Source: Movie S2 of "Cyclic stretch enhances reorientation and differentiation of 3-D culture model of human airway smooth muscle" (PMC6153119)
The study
The authors embed primary human bronchial smooth muscle cells from normal donors in type-I collagen gel held between two anchors. They examine cell orientation, actin fibres and contractile-protein expression with or without cyclic stretch, and test calcium signalling in the gel.

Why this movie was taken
It is part of the functional check of the unstretched (static) culture. Cells in the gel (72 h according to the caption, 48 h according to the main text) were loaded with the calcium dye fura-2. Colour shows the F340/F380 ratio, an index of intracellular calcium: black and blue are lower; green, yellow and red are higher (colour bar at right). During the recording 1 µM methacholine, then 10 mM CaCl2, was applied; the times of addition are not given. Single panel, fluorescence microscope, 20×/0.50 lens, room temperature. Numbered red boxes in the first frame are probably measurement regions. No clock or scale bar; frame interval not stated.

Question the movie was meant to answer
Does intracellular calcium in cells within the collagen gel change when these agents are applied, and if so, in which cells and how?

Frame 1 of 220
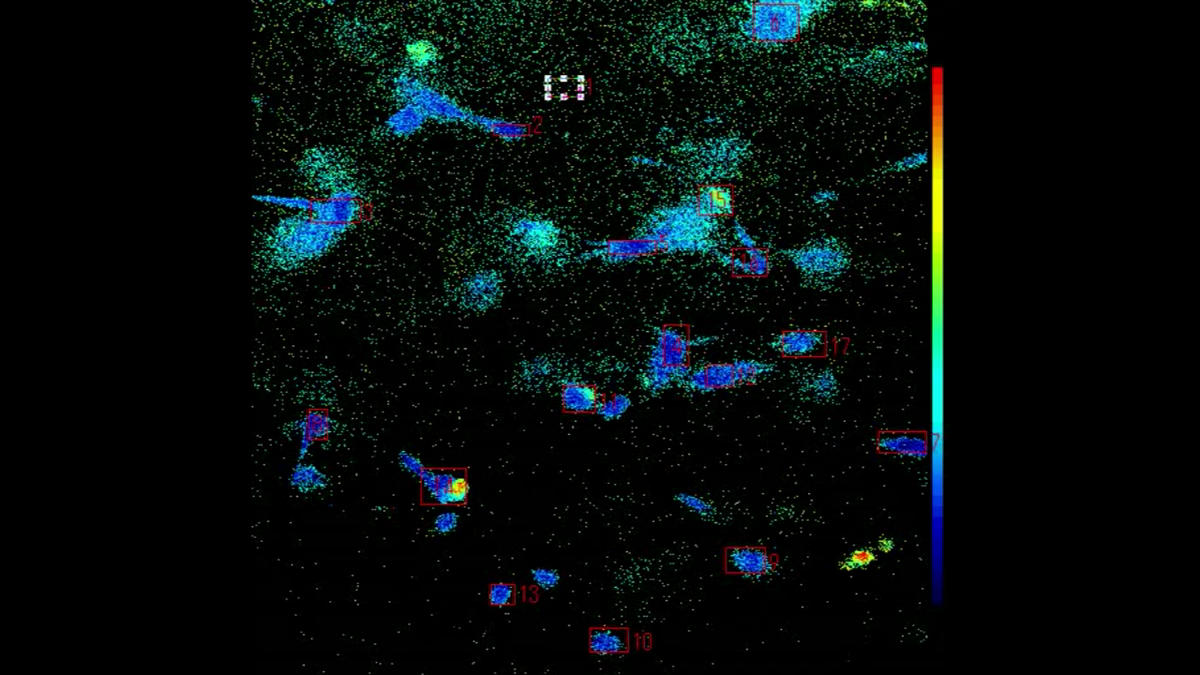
Human bronchial smooth muscle cells lie scattered at different depths in the collagen gel, and most appear to be at rest, with a low fura-2 ratio indicating low cytosolic calcium. Some are spindle-shaped or send out long processes (regions 2, 3 and 5), while others look short or round, perhaps because they run obliquely through the focal plane. Hazier cells read somewhat higher, but blur and gel background could shift their ratio, so I would not call them more active.

In airway smooth muscle generally, pumps keep calcium low by exporting it or loading it into the sarcoplasmic reticulum. Methacholine acts through M3 receptors, Gq and phospholipase C to make IP3, which releases that store; calcium entry can then sustain the rise, and calcium-calmodulin activates myosin light-chain kinase to drive contraction. The methacholine step asks whether this pathway survives in the gel. Added CaCl2 probably tests entry from outside.

One end of the cell in region 14 and a small unboxed body near region 9 are already near the top of the scale, while region 15 and the hazy body above the branched group read in the middle. With no agonist response yet shown, these could be stressed or dying cells, spontaneous activity, a higher resting ratio, or debris. Region 1 encloses empty gel, probably as the background reference.

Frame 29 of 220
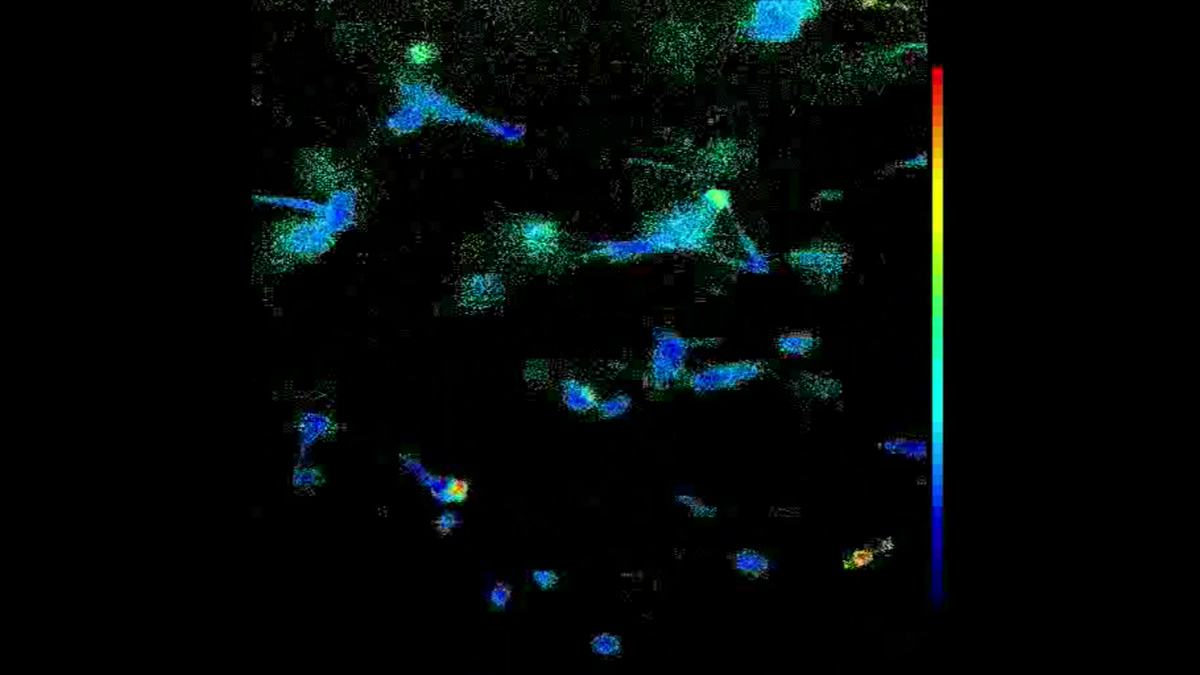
The cell in region 17 fires a calcium transient on its own while its neighbours stay at rest. Its fura-2 ratio is low through frame 19, rises across the whole visible body at frame 20, peaks at frame 21 and is nearly back to baseline by frame 24. The rise probably reflects a burst of release from the sarcoplasmic reticulum, perhaps with some entry, and the fall shows that this cell can clear calcium again, presumably through SERCA and plasma-membrane pumps. The nearby cells in regions 4 and 12 do not follow, so the signal did not visibly spread.

A single responder suggests spontaneous activity, which has been reported in cultured airway smooth muscle from healthy and asthmatic donors (PMC4190647), rather than methacholine reaching the culture. Slow diffusion through gel or one unusually sensitive cell could also explain it. The hot end in region 14 and the body near region 9 stay high without a clear cycle, which favours damage or debris for them. Region 15 holds a steady middle ratio, which may simply be its resting level.

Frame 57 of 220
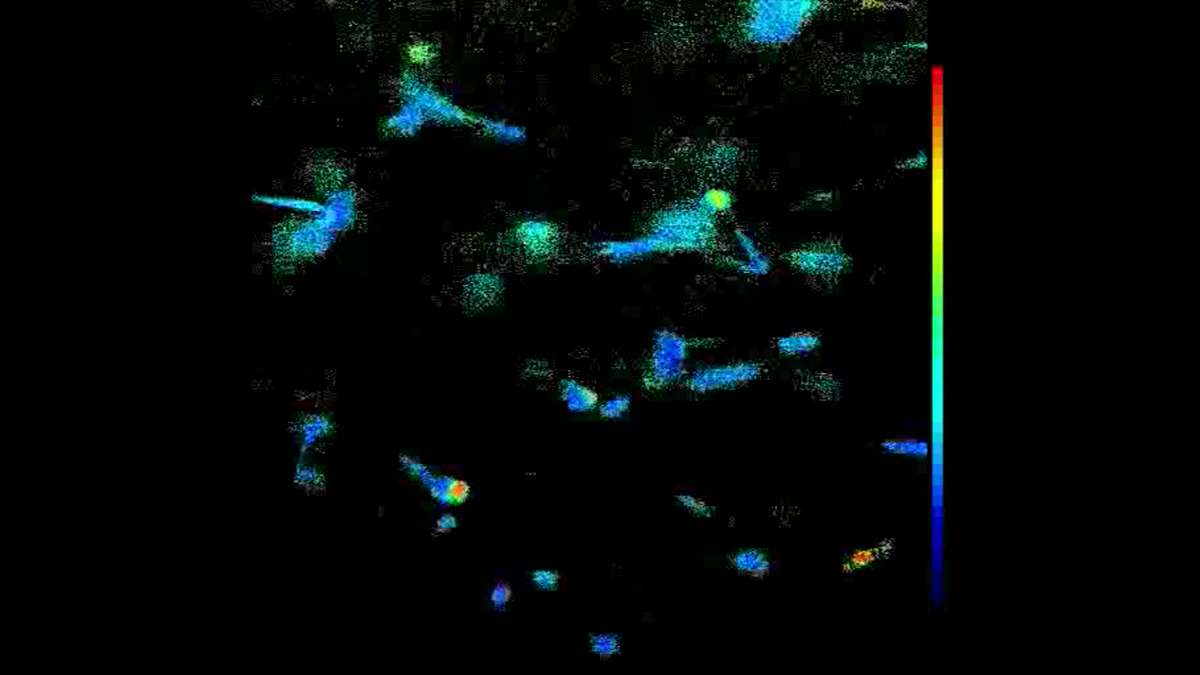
The muscle cells hold their calcium low for most of this interval, so no clear agonist response has begun. The exception is the elongated cell beside the upright one in the central cluster: at frames 52 and 53 the end nearest its neighbour reads higher while the rest stays low, and by frame 55 this has gone. That may be a brief local release from the sarcoplasmic reticulum that failed to spread along the cell, but it is small and a neighbouring structure could contribute.

At frame 57 most of the sharply focused, low-ratio cells step up slightly together, whereas the hazy cells, the large top cell and region 15 hardly change. Methacholine could be starting to act, but receptor-driven release usually differs in timing and size between cells. So small and shared a step, in a single frame and strongest in cells near the bottom of the scale, is more likely a flicker in the recording or background. Larger, cell-specific rises that last would be needed to show M3 signalling.

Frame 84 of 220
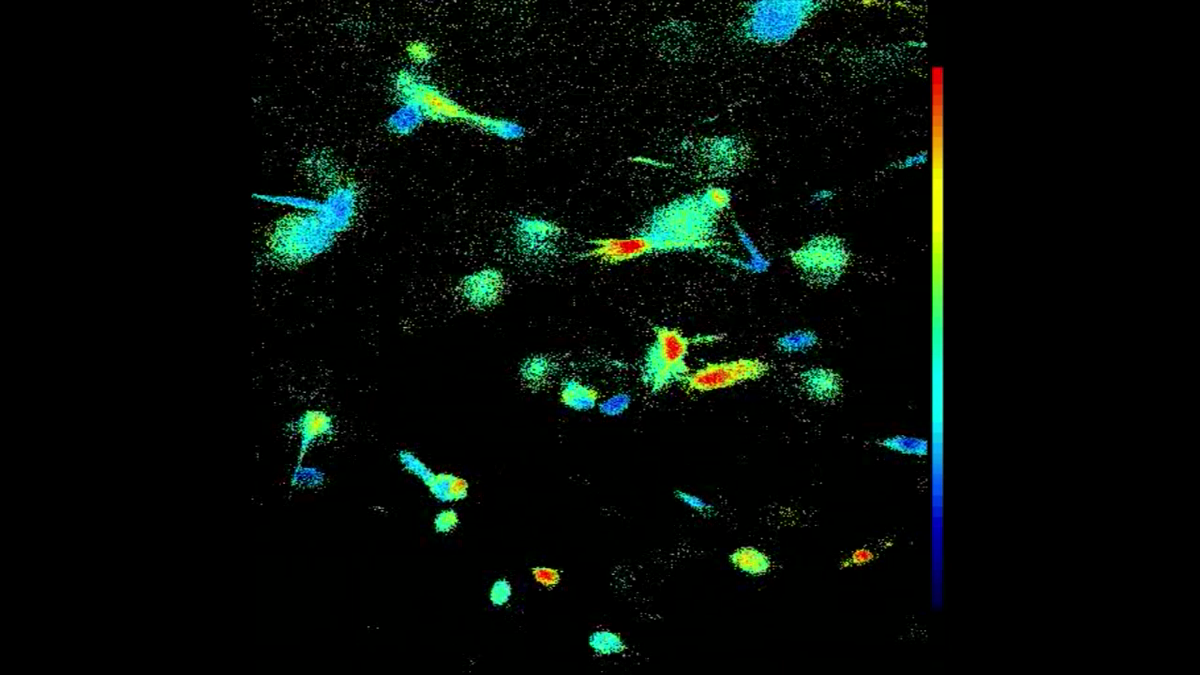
Many of the muscle cells now release calcium almost together, the first widespread response and probably the one to methacholine. At frame 80 alone, the same side of nearly every sharp cell reads high and the opposite side low, as if the gel moved between the paired fura-2 exposures; adding the drug could have caused such a bump. Hazy cells and the upright central cell begin to rise by frames 82 to 83. By frame 84 the ratio is at the top of the scale in parts of both central cells, in the tapered end beside the large hazy cell and in a small cell near the bottom. Such speed fits M3-driven, IP3-mediated store release, although entry could contribute.

The response is selective. The right-edge cell, the V-shaped cell, the small body beside the central pair and one lobe of the branched group stay low, which argues against a global optical shift. These cells may have fewer receptors, emptier stores or later drug access.

Before this wave, region 17 fired alone twice more, at frames 62 to 65 and again at 70 to 73, with recovery between. Repeated transients that recruit no neighbour point to a spontaneously active cell. It is low at frame 84, perhaps refractory. The step at frame 57 was gone a frame or two later, so it was not the onset. No clear contraction is visible.

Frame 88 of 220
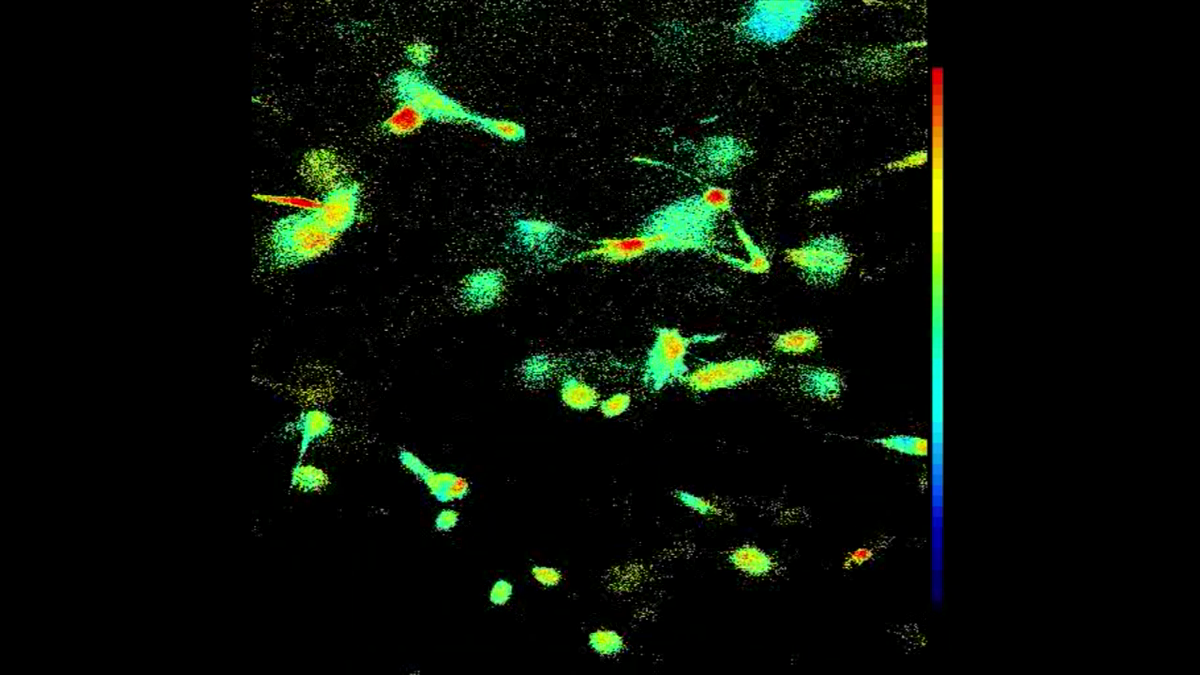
The muscle cells that looked unresponsive were mostly just late, so recruitment to the probable methacholine response is now nearly complete. By frame 85 the V-shaped cell, the small body beside the central pair and the right-edge cell have all raised their fura-2 ratio, as has the low lobe of the branched group, which peaks a frame or two later. This weakens my suggestion of few receptors or empty stores. Region 17 also responds strongly at frame 85, so it was not refractory and had releasable calcium again. Region 15, steady until frame 84, climbs to the top of the scale by frame 86, so it is a live, responsive cell or cell part rather than debris. The thin process at the left makes the same jump at frame 85.

The hazy body below region 8 stays low until about frame 87, and the large hazy cell at the top rises only partway by frame 88. Late cells lie among early ones with no clear travelling front, so each probably reaches its IP3 release threshold independently, though drug access at different depths could contribute.

The central pair is already falling from its peak but remains above rest, as pumps begin to outpace release, perhaps with entry sustaining the remainder.

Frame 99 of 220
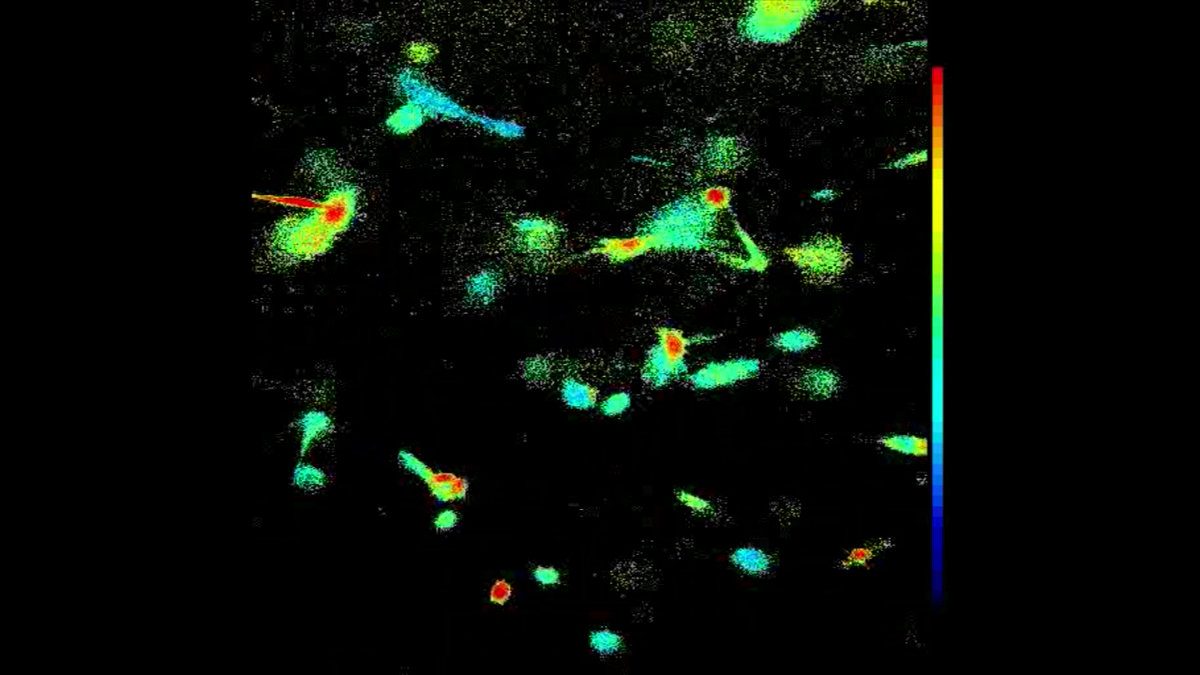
Many cells climb to a second crest of calcium around frames 93 to 96, then leave it at different rates. Region 8, the small round cell below region 14, the body of region 14 and the upper cell at the left all pass their first peak, and the upright central cell, which had been falling, returns to the top of the scale while its partner rises only slightly. This could be further IP3-driven release as stores refill or methacholine keeps arriving through the gel, or calcium entry. The large hazy cell at the top, weak at frame 88, peaks around frame 95, so it was late.

Clearance then begins unevenly. The spindle-shaped cell of the branched group drops steeply after frame 95 to a low fura-2 ratio, and several small round cells also fall. SERCA and plasma-membrane pumps are probably outpacing a waning release, through partial store depletion or receptor desensitization. Region 13, a small round cell near the bottom, jumps at frame 91 and stays at the top of the scale, suggesting sustained entry or failing calcium control.

A background shift may add to the small rise and fall shared by many cells, but it cannot explain such large, cell-specific changes.

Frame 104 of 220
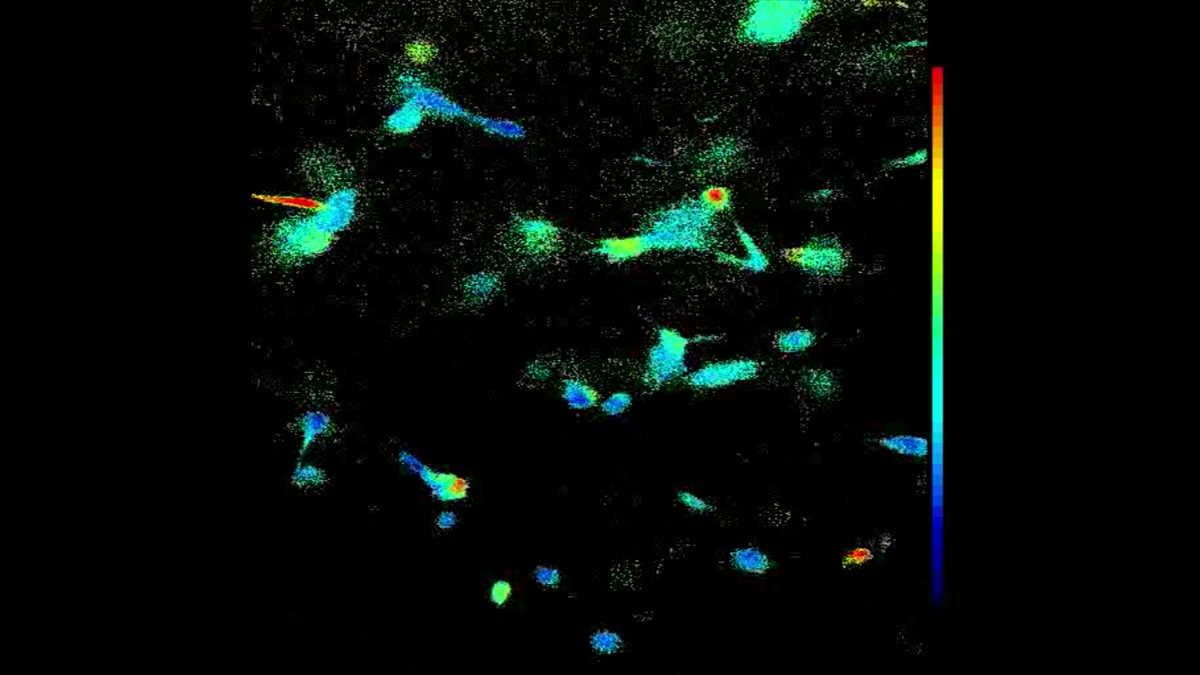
Calcium clearance now dominates across the culture, as pumping outpaces release and entry in most cells. The spindle-shaped cell of the branched group, most small round cells and the right-edge cell settle to a low fura-2 ratio. The upright central cell loses its renewed rise by frame 104, so that was a transient second release or entry episode. Region 13, the small round cell near the bottom, also falls from the top of the scale to a middle value, which argues against my suggestion of failing calcium control.

Recovery is uneven: the elongated central cell and the hazy cells remain intermediate, perhaps through residual entry or, in hazy cells, blur. Region 15 only begins to come down from the top of the scale. At the left, the upper cell drops sharply by frame 102 while the thin process touching it stays high, so the process probably belongs to a separate cell that is slower to clear calcium.

A sharper shared drop at frame 102 may include a background shift, but the unequal falls indicate real clearance. Nothing here indicates a CaCl2 response yet.

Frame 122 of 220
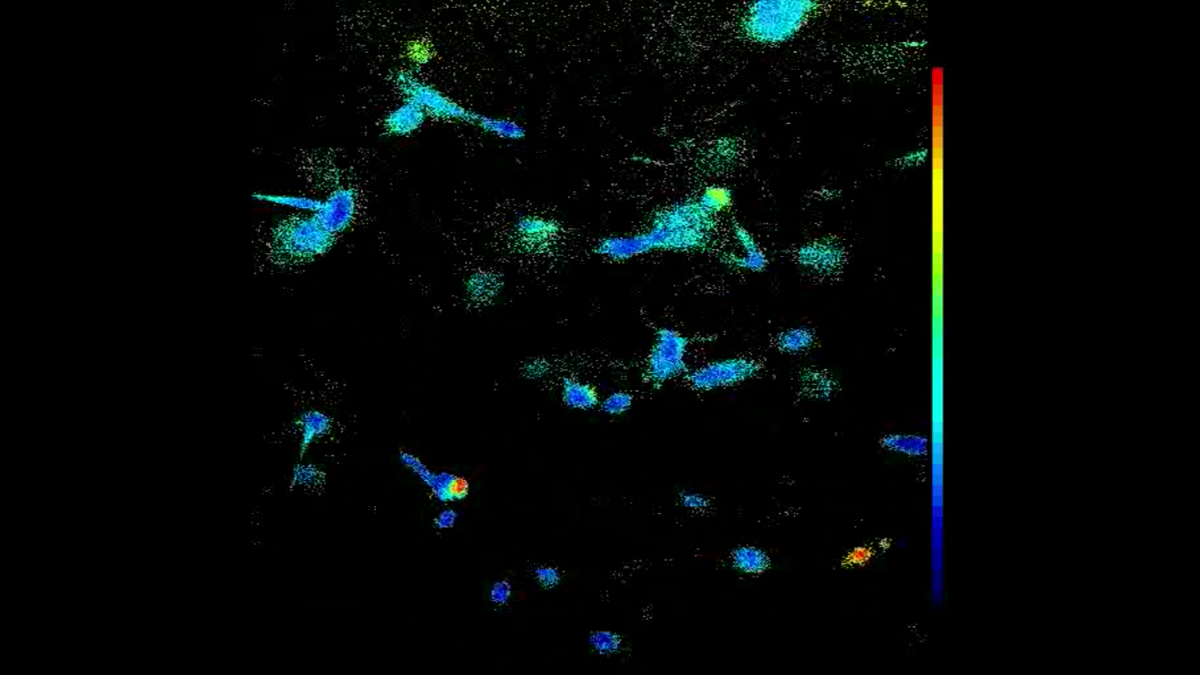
The muscle cells complete most of their recovery, returning calcium close to rest by about frame 113 and then holding it there. The central pair, the tapered end beside the large hazy cell and the small round cell near the bottom all reach a low fura-2 ratio without rebounding, so SERCA and plasma-membrane pumps are keeping ahead of release and entry. If methacholine is still present, receptor desensitization or partly emptied stores could explain the quiet. The lack of a sustained plateau would also fit little calcium outside the cells, which is probably why CaCl2 is to be added.

The thin process at the left drops steeply between frames 107 and 110, so it too clears calcium, only later than its neighbour. Region 15, the small bulb by the hazy central cell, returns by frame 110 to the middle ratio it held before the wave; that is recovery to its own resting level, so its resting calcium may be higher or its ratio offset by overlapping signal. The hot end in region 14 and the body near region 9 stay high, still suggesting damage or debris. No CaCl2 response is visible.

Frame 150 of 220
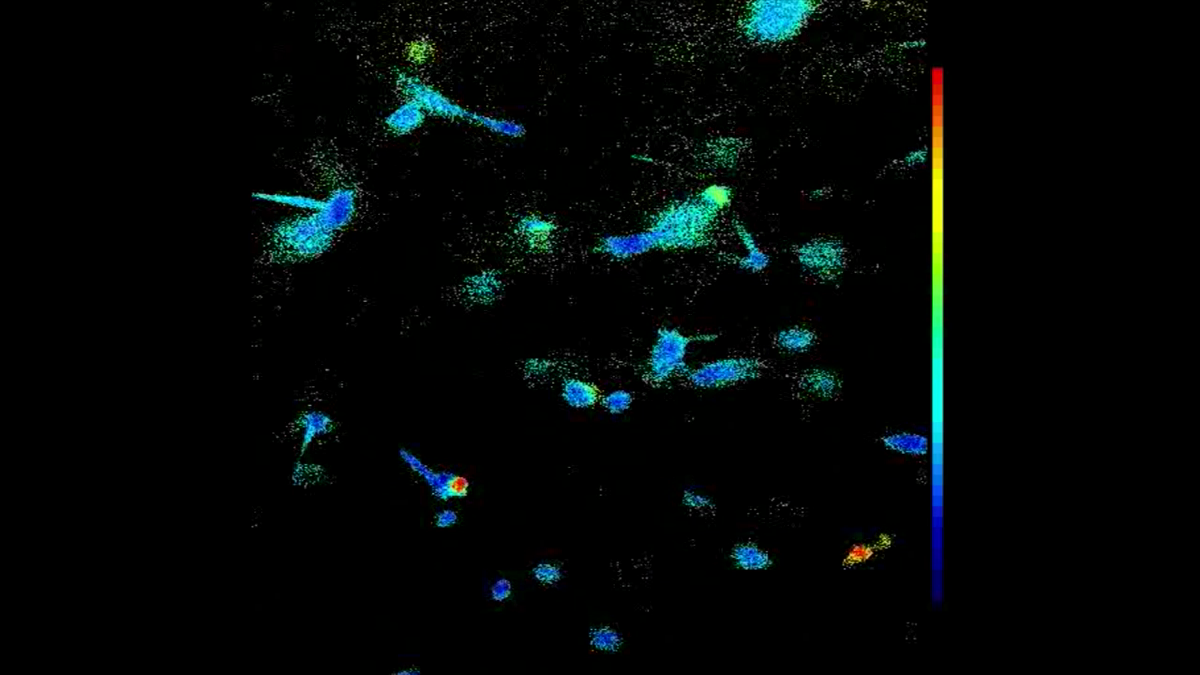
The muscle cells stay quiet, holding calcium near rest with no new transient, oscillation or coordinated rise. The central pair, the branched group and the right-edge cell keep a low fura-2 ratio throughout, so release and any entry remain balanced by pumping. In airway smooth muscle generally, continued agonist with calcium outside often gives a plateau or oscillations. Their absence again fits desensitized receptors, partly emptied stores or scarce external calcium, and these cannot be separated here. Region 17, which fired repeatedly before the first wave, is also silent.

Several small cells, such as one near the bottom and the smaller cell left of the central pair, read slightly higher by frame 150. This is too small and too widely shared to count as a CaCl2 response. Either CaCl2 has not reached the cells, or they are admitting no more calcium than their pumps can remove.

Region 15 keeps the same middle ratio it had before the first wave. The hot end in region 14 and the body near region 9 stay high, so damage or debris remains the likelier reading for those two.

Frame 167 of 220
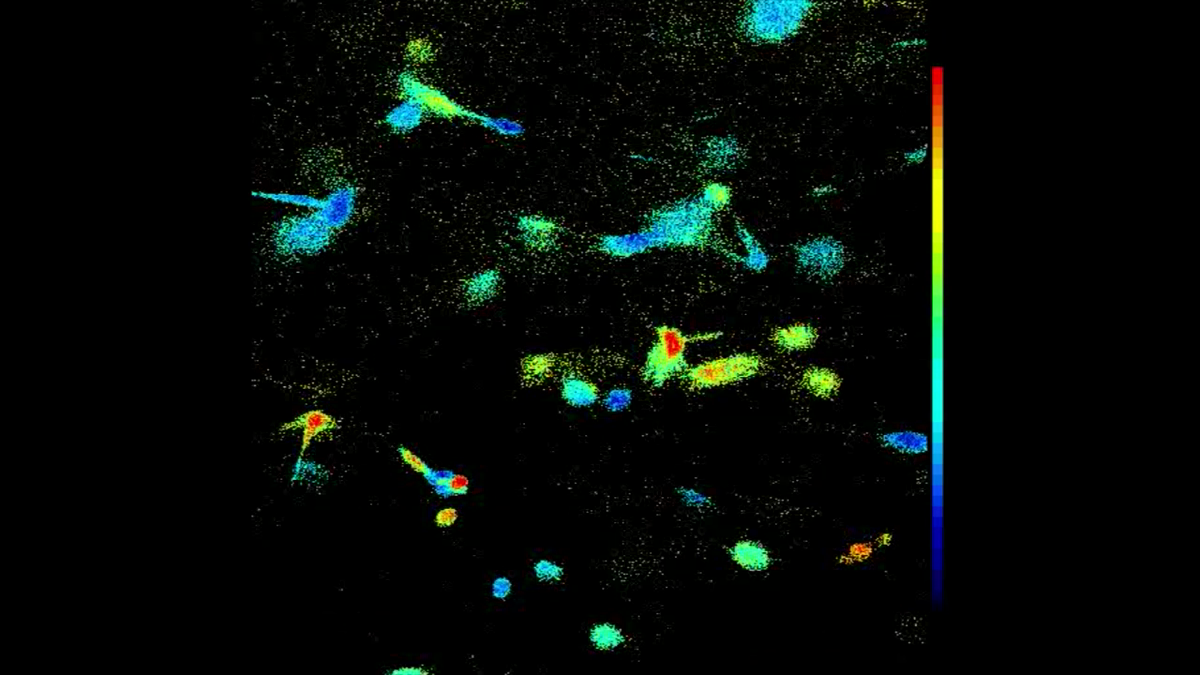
A second wave of calcium rises begins, probably the response to CaCl2. One small round cell near the bottom starts by frame 156 and another by 159. By frame 164 the elongated central cell, the stalked cell of region 8 and the small round cell below region 14 are clearly raised. By frames 166 to 167 the upright central cell reaches the top of the scale at one end, and several neighbours and the spindle cell of the branched group have joined.

Restored external calcium could enter through store-operated or receptor-operated channels and trigger further store release. High external calcium could also act as an agonist: human airway smooth muscle has a calcium-sensing receptor that can release stores through IP3 receptors (PMC8006428). A late methacholine response remains possible. The rough spread from the bottom upward might reflect solution arrival, but the right-edge cell and the small cell beside the central pair stay low, as does the pair in region 3, so sensitivity also differs and a global optical shift is unlikely.

The earliest small cell is already recovering by frame 164, showing active clearance. The process of region 14 rises from frame 165 while the adjoining segment stays low, suggesting a local signal or separate cells. The field of cells also begins to draw together along one axis, by about 0.5% since frame 150.

